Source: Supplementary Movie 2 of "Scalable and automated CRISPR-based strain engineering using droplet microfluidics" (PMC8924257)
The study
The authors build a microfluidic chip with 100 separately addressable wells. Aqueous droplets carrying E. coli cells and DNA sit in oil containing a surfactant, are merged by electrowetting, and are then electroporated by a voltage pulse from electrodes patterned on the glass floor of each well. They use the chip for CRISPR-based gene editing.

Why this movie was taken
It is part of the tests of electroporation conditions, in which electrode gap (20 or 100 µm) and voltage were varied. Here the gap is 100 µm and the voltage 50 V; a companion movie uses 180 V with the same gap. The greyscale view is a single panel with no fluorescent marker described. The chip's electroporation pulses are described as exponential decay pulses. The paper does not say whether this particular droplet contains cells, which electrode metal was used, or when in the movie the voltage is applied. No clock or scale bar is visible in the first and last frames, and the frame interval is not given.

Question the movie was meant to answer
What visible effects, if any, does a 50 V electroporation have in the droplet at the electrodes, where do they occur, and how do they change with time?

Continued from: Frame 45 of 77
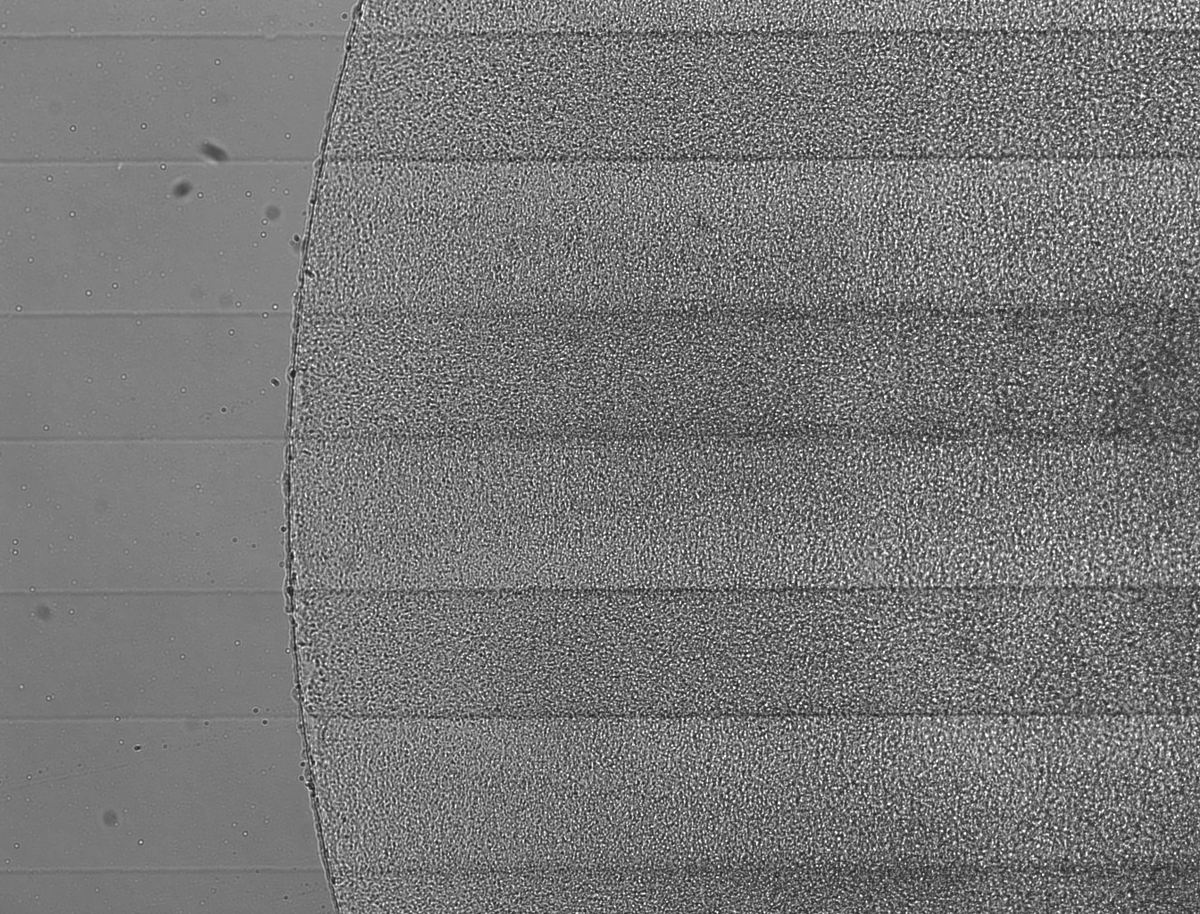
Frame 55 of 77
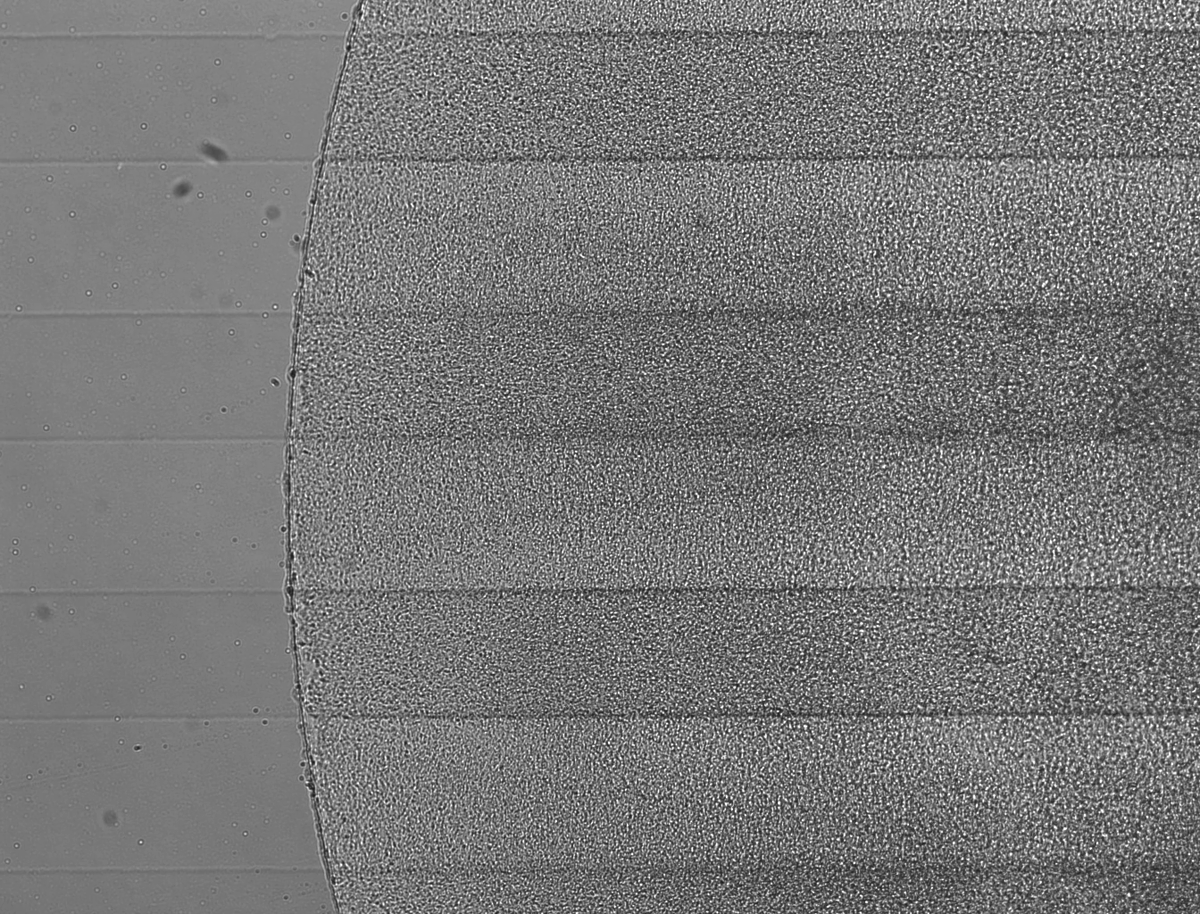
The droplet continues its slow recovery, with no second response. No new spots appear at the electrode edges, no flow streaks return over the narrow bands, and the interface stays where it was, so there is no sign of renewed electrolysis or another pulse.

The narrow bands move slightly closer to the gaps in brightness, and the edge-to-edge alignment in the gaps weakens a little but is still present. The fine grain keeps rearranging while this faint order survives. That argues against most of the particles being stuck to the floor, an option I left open earlier, and fits crowded, mobile rods, probably E. coli, gradually losing a shared orientation. A weak residual field is still possible.

The haze along the spot-flanked edges is marginally softer, and the dark patch over that strip stays in place without clearly spreading. Locally gathered or altered cells remain the likelier explanation, but their viability cannot be read from this contrast.

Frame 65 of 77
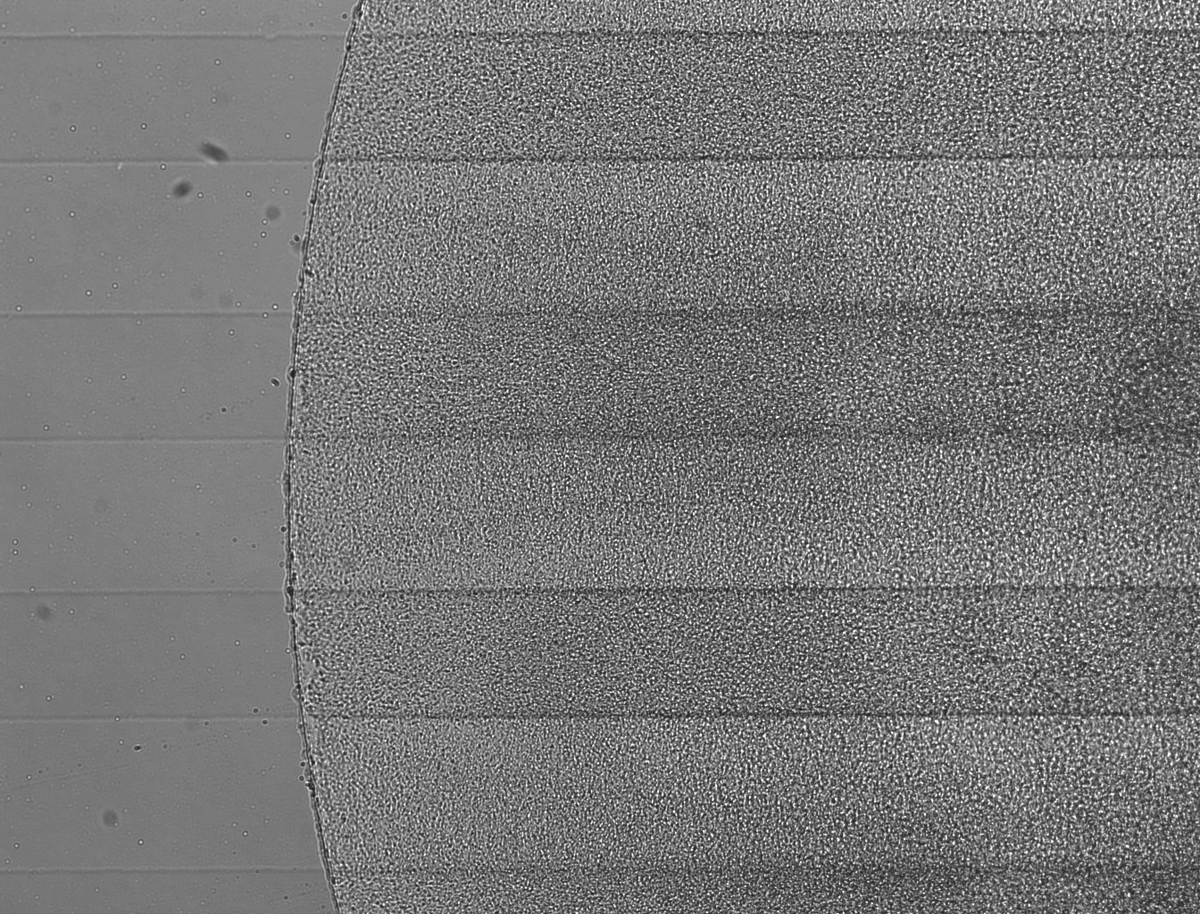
The droplet stays in its slow recovery and shows no second response: the interface is unmoved, no bubbles form at the electrode edges and no flow returns over the narrow bands. The gaps look slightly less ordered by the end, but a weak edge-to-edge grain survives, and they stay brightest beside the spot-free electrodes. If the grain is E. coli, neighbouring rods are probably still losing a shared orientation under crowding.

Mobility is less uniform than I implied. Deep in the droplet, the grain over the spot-flanked strip now keeps its pattern somewhat better over this interval than the grain in the gaps or over the neighbouring strips, although before the pulse all bands rearranged at the same rate. Tighter packing of cells swept there, sticking to the electrode, or loss of motility could each slow it. Video compression carries some texture between frames everywhere, so the difference matters more than the absolute rate.

The edge haze and the dark patch stay put and soften only marginally, so whatever gathered or altered the material there has left a local change that outlasts the gas. Whether those cells are alive remains unknown.

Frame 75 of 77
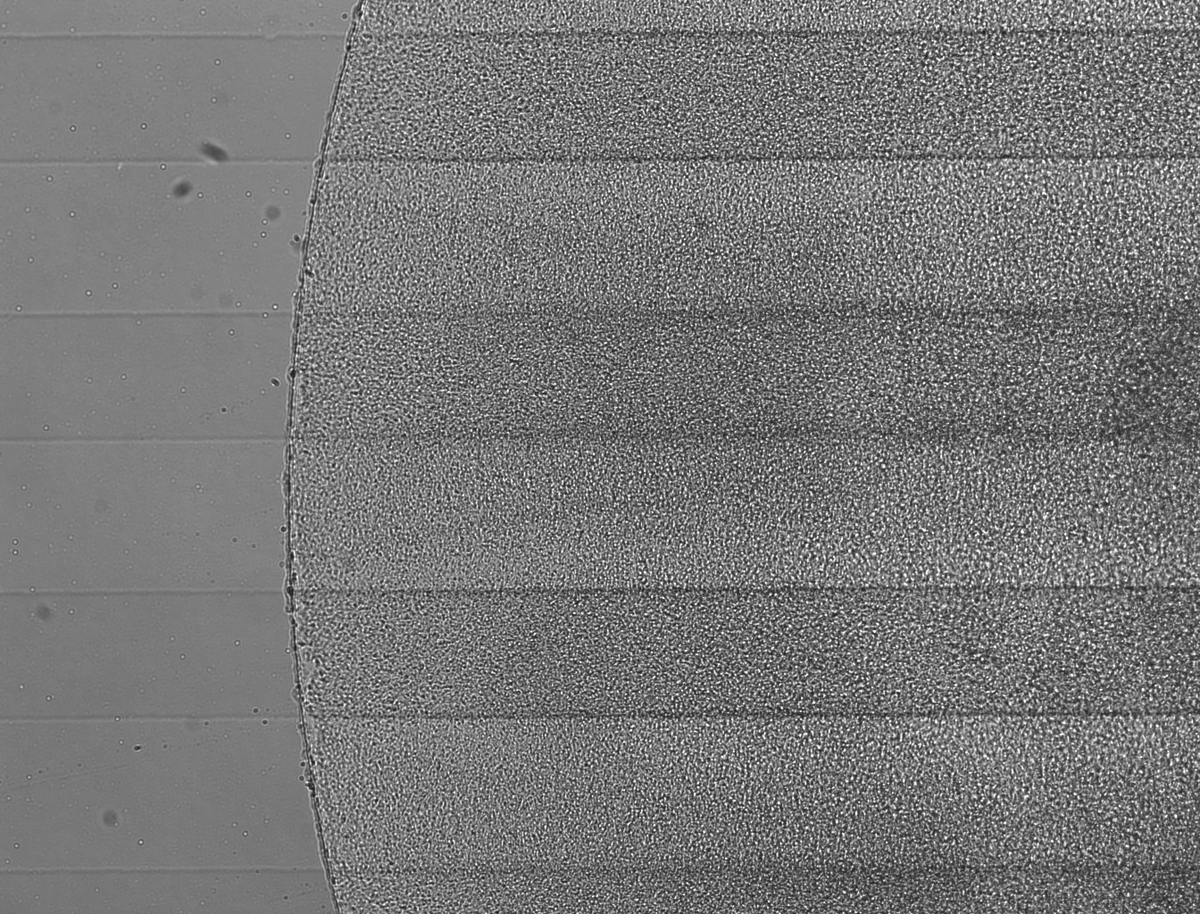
The droplet changes little here and is settling without having fully recovered. The interface is unmoved, and no bubbles or flow streaks return, so there is no sign of another pulse. A weak edge-to-edge grain survives in the gaps, with changes from the previous note no larger than frame-to-frame flicker. If the grain is E. coli, crowded rods are probably still losing their shared orientation, too slowly to follow over ten frames, or about 1 s; a weak residual field is not excluded.

The edge haze and dark patch stay beside the same strip, and the gaps remain brightest beside the spot-free electrodes, as expected if displaced cells have not spread back. A small dark cluster over the neighbouring narrow strip also keeps its place while the grain around it rearranges, which suggests that some material is clumped or held near the floor.

So at 50 V the flow died away and the gas bubbles were small and reversible, but the suspension still carries an electrode-patterned change about 7 s after the pulse. Poration, DNA uptake and survival would need a dye or plating assay.

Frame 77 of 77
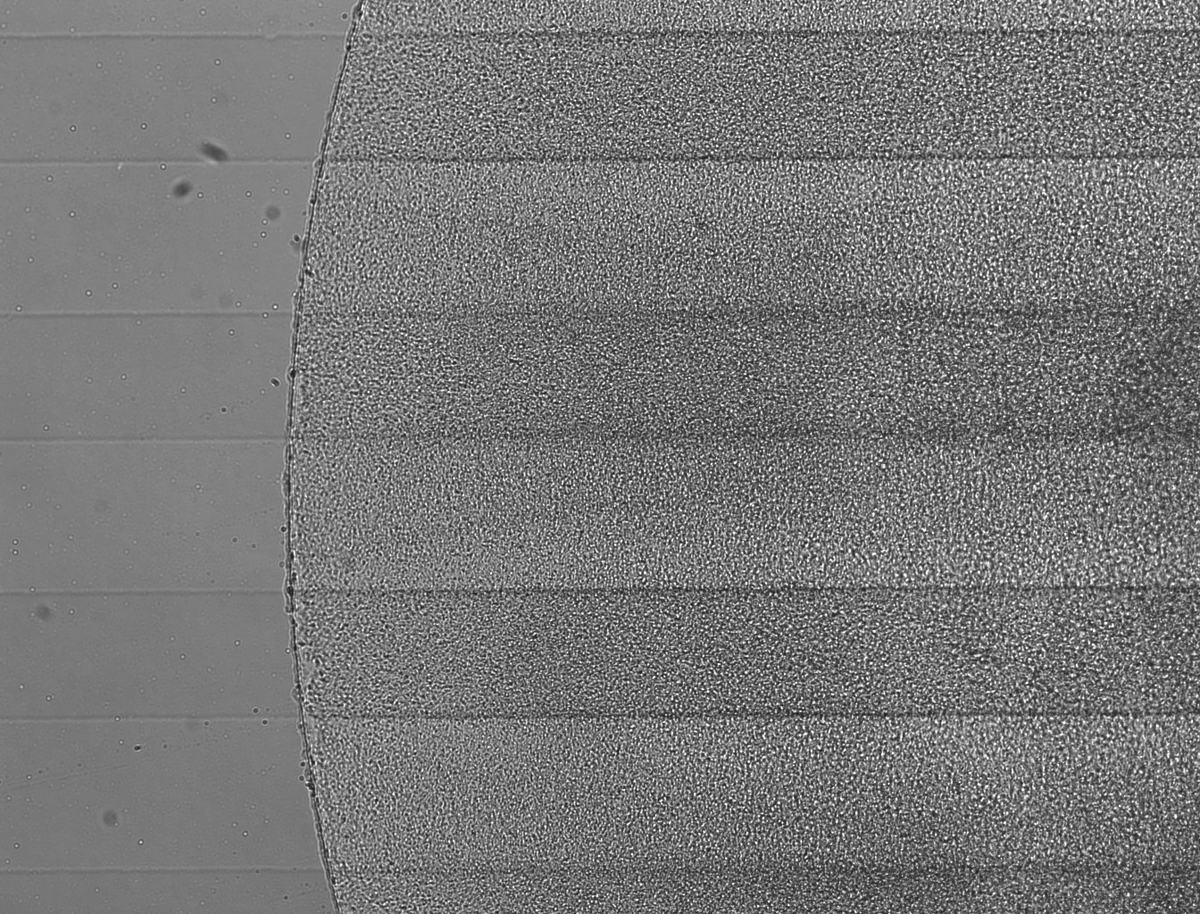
The droplet does not visibly change over these last two frames. The fine grain, probably E. coli, keeps jostling, so the suspension remains mobile, while the interface holds and no bubbles or flow streaks return. The edge haze and the dark patch by the same narrow strip stay in place, the gaps remain brightest beside the spot-free electrodes, and a weak edge-to-edge grain survives in them.

The movie therefore ends before the suspension has returned to its starting state, roughly 7 s after the pulse if the bubbles lasted the 3 s the authors state. That is long enough for heat and small ions to even out across a gap, but far too short for displaced, crowded bacteria to diffuse back, so the remaining pattern need not be permanent. Gathered cells, perhaps some of them altered, remain the likelier source of the haze. An intact droplet shows that 50 V did not disrupt the compartment, but says nothing about whether membranes opened, took up DNA or resealed.

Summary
The droplet probably holds a dense *E. coli* suspension over parallel electrodes. In electroporation, a field charges cell membranes until transient pores admit DNA. Frames 1–5 show slowly jostling grain with only very weak electrode-locked order. At frame 6 the pulse very probably arrives: grain in the wide bands aligns from edge to edge, marking these as likely gaps, and streaks weakly along the narrow bands, the likely electrodes. Each gap brightens beside one electrode, while alternate strips darken and gain dark spots along their edges, very probably electrolytic gas. Cells have probably been swept toward those strips.

The streaks fade by about frame 8, but a decaying drift along the spot-flanked strip continues for many frames. The spots shrink steadily in place and merge into edge haze by about frame 35. The authors' caption gives the bubbles about 3 s, so a frame is roughly 0.1 s. Alignment falls by about half but survives to frame 77, some 7 s after the pulse, while the brightness gradient across the gaps barely relaxes. A dark patch over one spot-flanked strip was already faint in frame 1 and was deepened by the pulse.

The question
The movie answers this largely. Visible effects begin at frame 6: alignment across the gaps, a shift of brightness toward alternate strips, weak streaming over the electrodes, and small bubbles along both edges of one strip and the visible edge of the next but one. Frame 9 shows the bubbles and alignment, frame 35 the residual haze, and frames 55 and 77 the slow, incomplete recovery. The interface stays intact. So 50 V produces small, edge-located, reversible electrolysis, plus a longer-lived displacement and ordering of the suspension. In the companion 180 V movie, ring-like bubbles are larger, some last to its end, and resolved rods thin out beside the bubble-free electrode. Exact pulse timing, polarity and gas composition remain unconfirmed, and poration, DNA uptake and survival cannot be seen.

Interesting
1. The suspension stays ordered across the gaps after the bubbles dissolve (frames 35–77). Crowded rods may hold each other in line, or a weak field may linger. I am confident of the pattern, moderately of the cause. Test: record voltage with timed frames, dilute the cells, and compare spherical particles.

2. Only alternate strips carry bubbles and then haze, and the gaps clear beside the strips between them (frames 6–77). I am confident of the pattern and fairly confident that cells moved. Hydrogen would make the bubbled strips cathodes, whereas electrophoresis of negatively charged *E. coli* (PMC13298883) would make them anodes; flow could override either clue. Test: reverse polarity, label the cells to map their density, and add a pH dye.

3. Deep in the droplet, grain over the spot-flanked strips comes to rearrange more slowly than elsewhere, although all bands moved alike before the pulse (frames 1–5 and 40–70). Tighter packing, adhesion or damaged cells could explain it; confidence in the cause is low. Test: track labelled cells by strip, with a membrane-integrity dye and plating.

